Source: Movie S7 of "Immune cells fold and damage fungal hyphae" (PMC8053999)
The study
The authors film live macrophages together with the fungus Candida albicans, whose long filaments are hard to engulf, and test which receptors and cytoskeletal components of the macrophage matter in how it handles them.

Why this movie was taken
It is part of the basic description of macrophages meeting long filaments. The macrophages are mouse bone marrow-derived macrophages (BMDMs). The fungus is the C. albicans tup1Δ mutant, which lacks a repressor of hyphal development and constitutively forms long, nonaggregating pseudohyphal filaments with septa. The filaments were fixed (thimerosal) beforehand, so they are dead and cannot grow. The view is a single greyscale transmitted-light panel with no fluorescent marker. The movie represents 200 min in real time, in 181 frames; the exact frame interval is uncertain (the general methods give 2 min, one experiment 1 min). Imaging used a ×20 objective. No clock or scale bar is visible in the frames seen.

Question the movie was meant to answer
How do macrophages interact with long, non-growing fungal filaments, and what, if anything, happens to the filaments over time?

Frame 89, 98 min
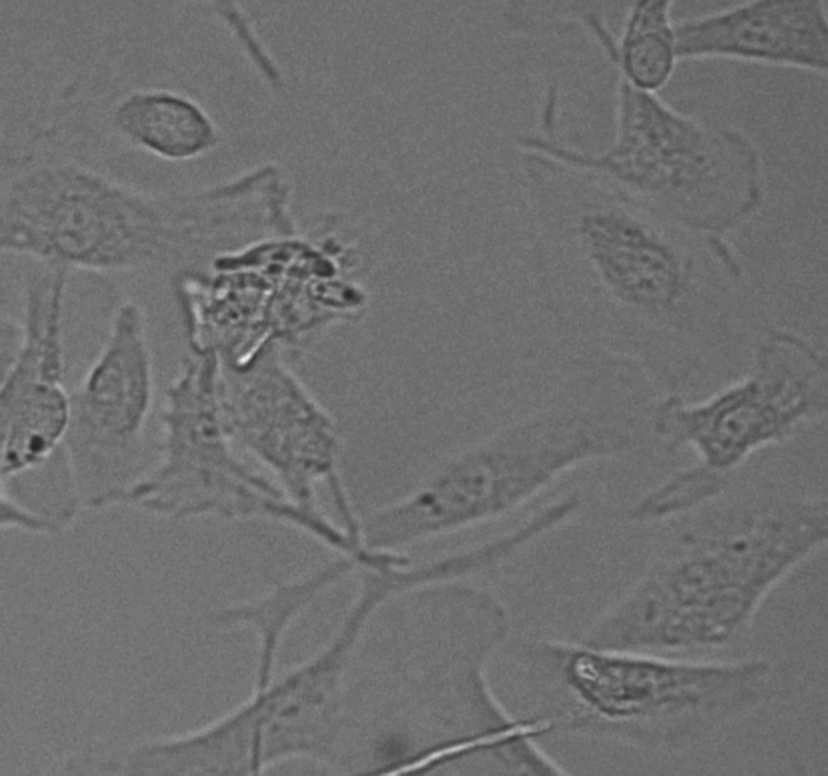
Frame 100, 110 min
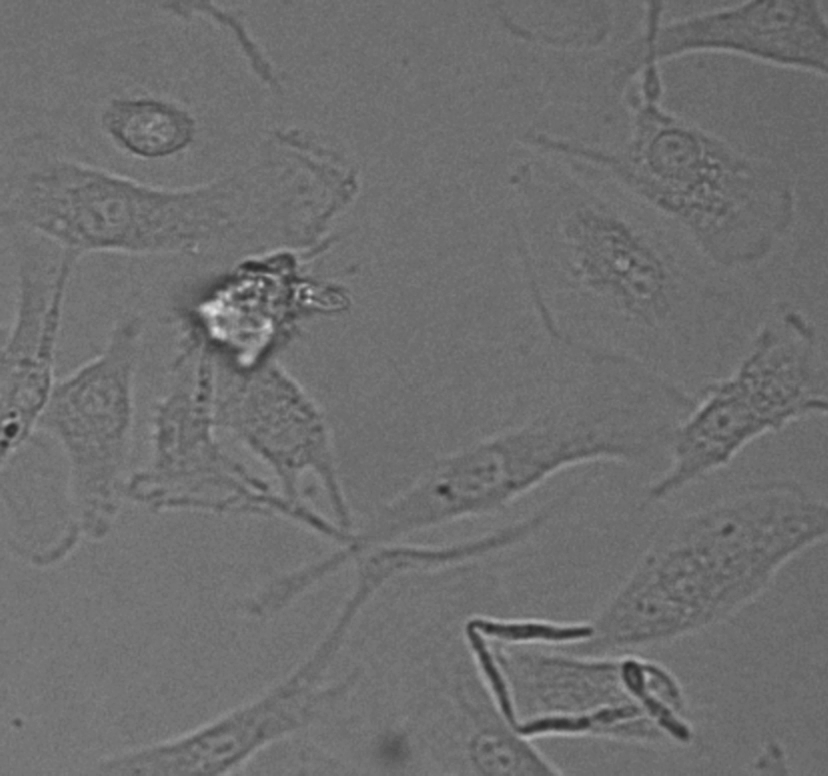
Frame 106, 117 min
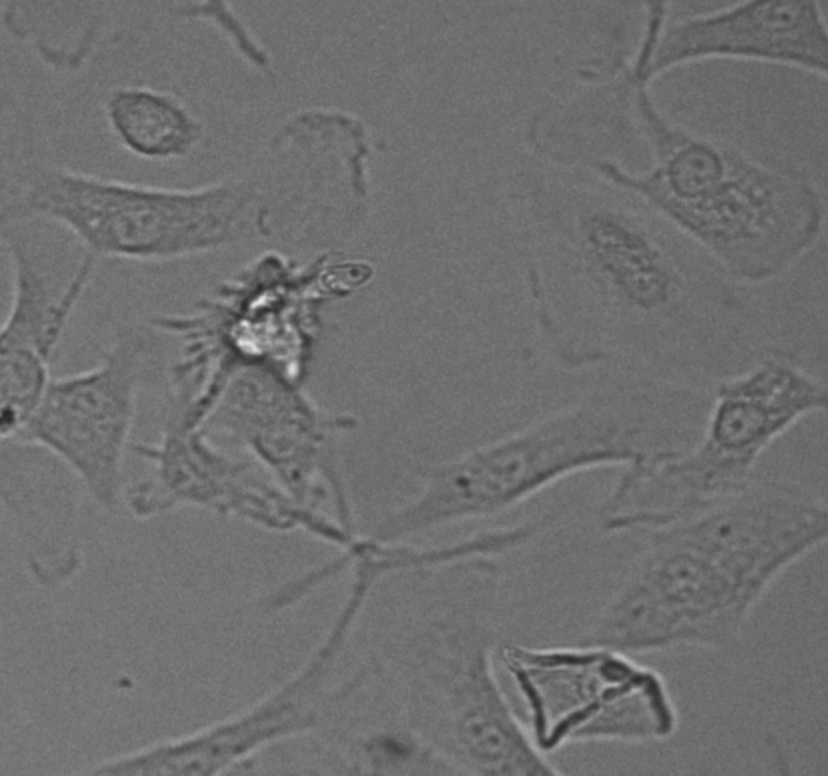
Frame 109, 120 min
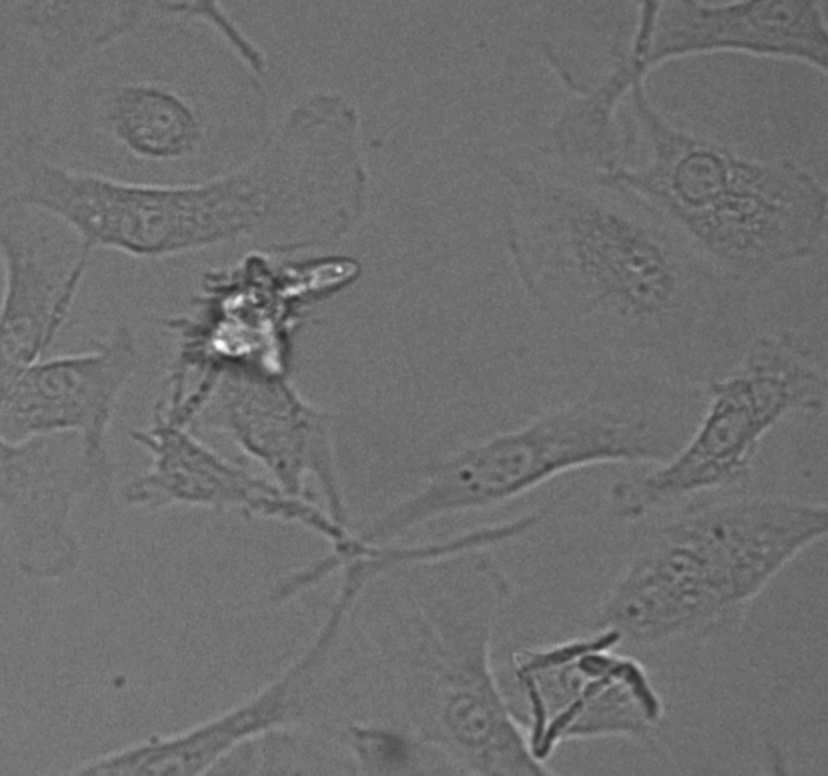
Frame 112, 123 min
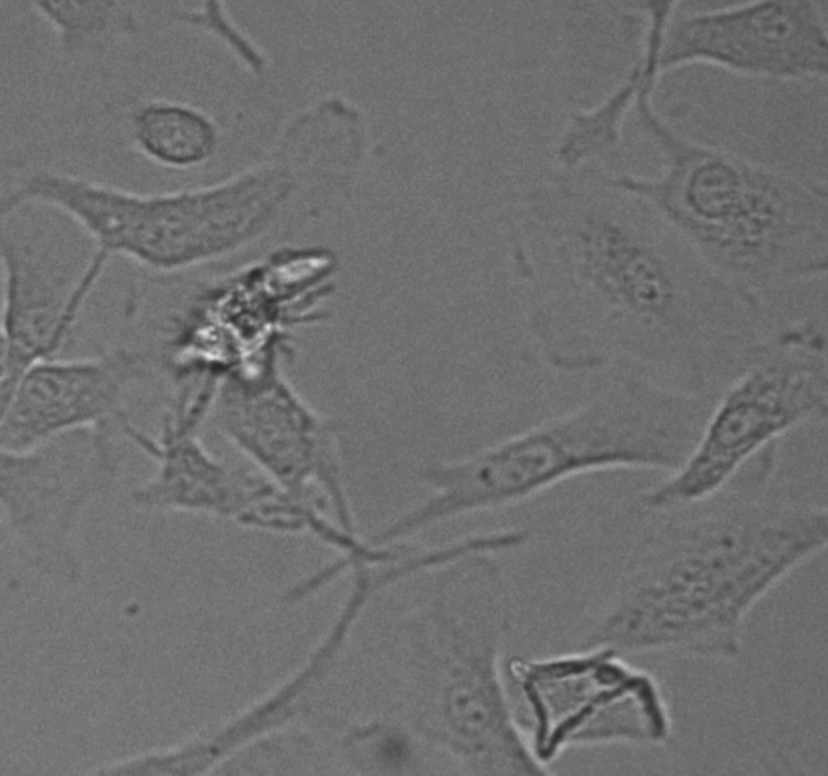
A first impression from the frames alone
A macrophage folds a dead filament longer than itself at sharp corners within minutes. Seen: the filament's long, fairly straight free arm (102 min) is angled at the cell edge by 108 min. By 110 min a second corner doubles the outer part back, and by 113 min the fungus forms a compact frame around the cell. Segments stay straight between corners and I see no loss of length. Known: the fungus is fixed and cannot bend itself, and long hyphae usually stall phagocytosis. Inference: the macrophage shortens an over-long target by folding it, probably with actomyosin pulling between grips and probably at septa. The background predicts stalled handling, not this active reshaping.

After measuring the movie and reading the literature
Macrophage folds a long dead fungal filament
A macrophage takes hold of a dead fungal filament about twice its own length and within a few frames folds it at two sharp corners into a compact frame, just as the source paper reports for this movie.

The cause cannot be tested in this movie: it has no macrophage-free or inhibitor control, no 3D view and no marker. What follows is one folding event in one cell, supported by a second in Movie S6.

A macrophage near the lower edge meets a forked, fixed Candida filament about twice its own length. Drifting free, the filament is straight (frames 11-44). With the forked end drawn in, the long arm still projects beyond the cell and is nearly straight in frames 95-97. It then folds. Corner 1 drops to 129 degrees in frame 98, and corner 2 to 115 in frame 99 and 65 in frame 100. The span from fork to tip falls from 359 to 95 pixels over three frame intervals. Length along the filament is kept: 369 pixels before, 367 in frame 100 and 364 at the end, with low readings of 320 and 344 in frames 106 and 116. Segments stay nearly straight. Corner 1 tightens to about 41 degrees; corner 2 re-opens to 94 and closes again to 44. Corner 2 goes pale in frames 104-112, so partial fracture is possible.

A fixed fungus cannot bend itself, and flow is unlikely to close two hinges and keep corner 1 tightening. Macrophage force is the best explanation, at about 93%. Actomyosin and septal hinges are plausible only by extension from the paper: actin inhibitors abolish folding and blebbistatin reduces it, Dectin-1 and CD18 contribute, and folds of wild-type hyphae are often at septa. None of this was seen in this cell, and many filaments in the paper's control cells stay unfolded.

Of four other movies opened, S6 shows the fold clearly: the arm closes from 155 to 79 degrees over frames 19-21. S9 shows it less clearly, S8 was not measured, and S10 showed no sharp fold in the frames viewed.

The finding is the source paper's main result. Its title, Fig. 1B and this movie's own legend, 'folding another hypha multiple times (bottom)', report it. It is real but not new.

One detail goes beyond the text. In both measured folds a swelling, probably a membrane sleeve, moves outward along the free arm first. In S7 it is gone from the outer filament as corner 2 closes; in S6 it does not clearly vanish, so I no longer claim that its pull-back drives the fold. A pseudopod running along and then bending a silver nanowire is already printed (PMC12998087). I give this reading 25%.

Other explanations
1) Fungal growth or contact-guided bending. Against: filament fixed, length constant; the paper excludes it for fixed filaments. Under 1%.
2) Flow or stage movement swinging the free arm. For: the outer arm turns quickly in frames 97-100. Against: two successive hinges close to about 50-100 deg and corner 1 tightens further by frame 116; neighbouring cells show no shared movement. About 3% as the whole cause; a contribution cannot be excluded.
3) Projection of a tilting filament. Against: segment lengths conserved, segments near focus in frames 99-103. It can distort angles, mainly in frames 104-116. About 2%.
4) Partial fracture at a hinge, pieces staying end to end. For: corner 2 pales in frames 104-112, and S9's legend reports severing. About 25%; changes the state of the wall, not the fact of folding.
5) A neighbouring cell bracing or pulling. Corner 1 sits beside the neighbour's edge. About 15% as an aid, about 2% as the main cause; S6 folds with no neighbour at the corner.

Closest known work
PMC8053999 (opened): the source paper; same movie, same event, same explanation. Nothing in the submitted finding is new to it.
PMC12998087 (opened at keyword passages): a rat alveolar macrophage extends a pseudopod along a 139 um silver nanowire, then arcs, bends and winds it in. Same handling of a dead over-long target, by a pseudopod; differs in smooth spiral bending and in material. What is left as new is only the same pseudopod-like swelling before sharp folding of a fungal filament.
PMC10581180 (opened at keyword passages): Cx43 and phagosome repair help macrophages fold growing C. albicans hyphae; same process, live hyphae.
PMC5897098 (abstract only): long hyphae held in frustrated phagosomes with actin cuffs; the stalled outcome.

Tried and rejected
Drift by cross-correlating a dust spot: jumps of up to about 23 px in frames 90-93, probably from cells and filament crossing the box; not used. Frame splicing: rejected. Loss of length: rejected, except for temporary shortfalls in frames 106 and 116. Pre-existing bend: at most slight, 166-175 deg at corner 2. Corners as septa: not testable at this resolution. A pale gap near 130 px from the fork in frames 94-97, at the future corner 1, could be a weakening hinge but overlaps the neighbour's edge; no claim made. Sleeve pull-back as the cause of folding: not supported in S6, so withdrawn. Literature on filamentous bacteria gave nothing closer.

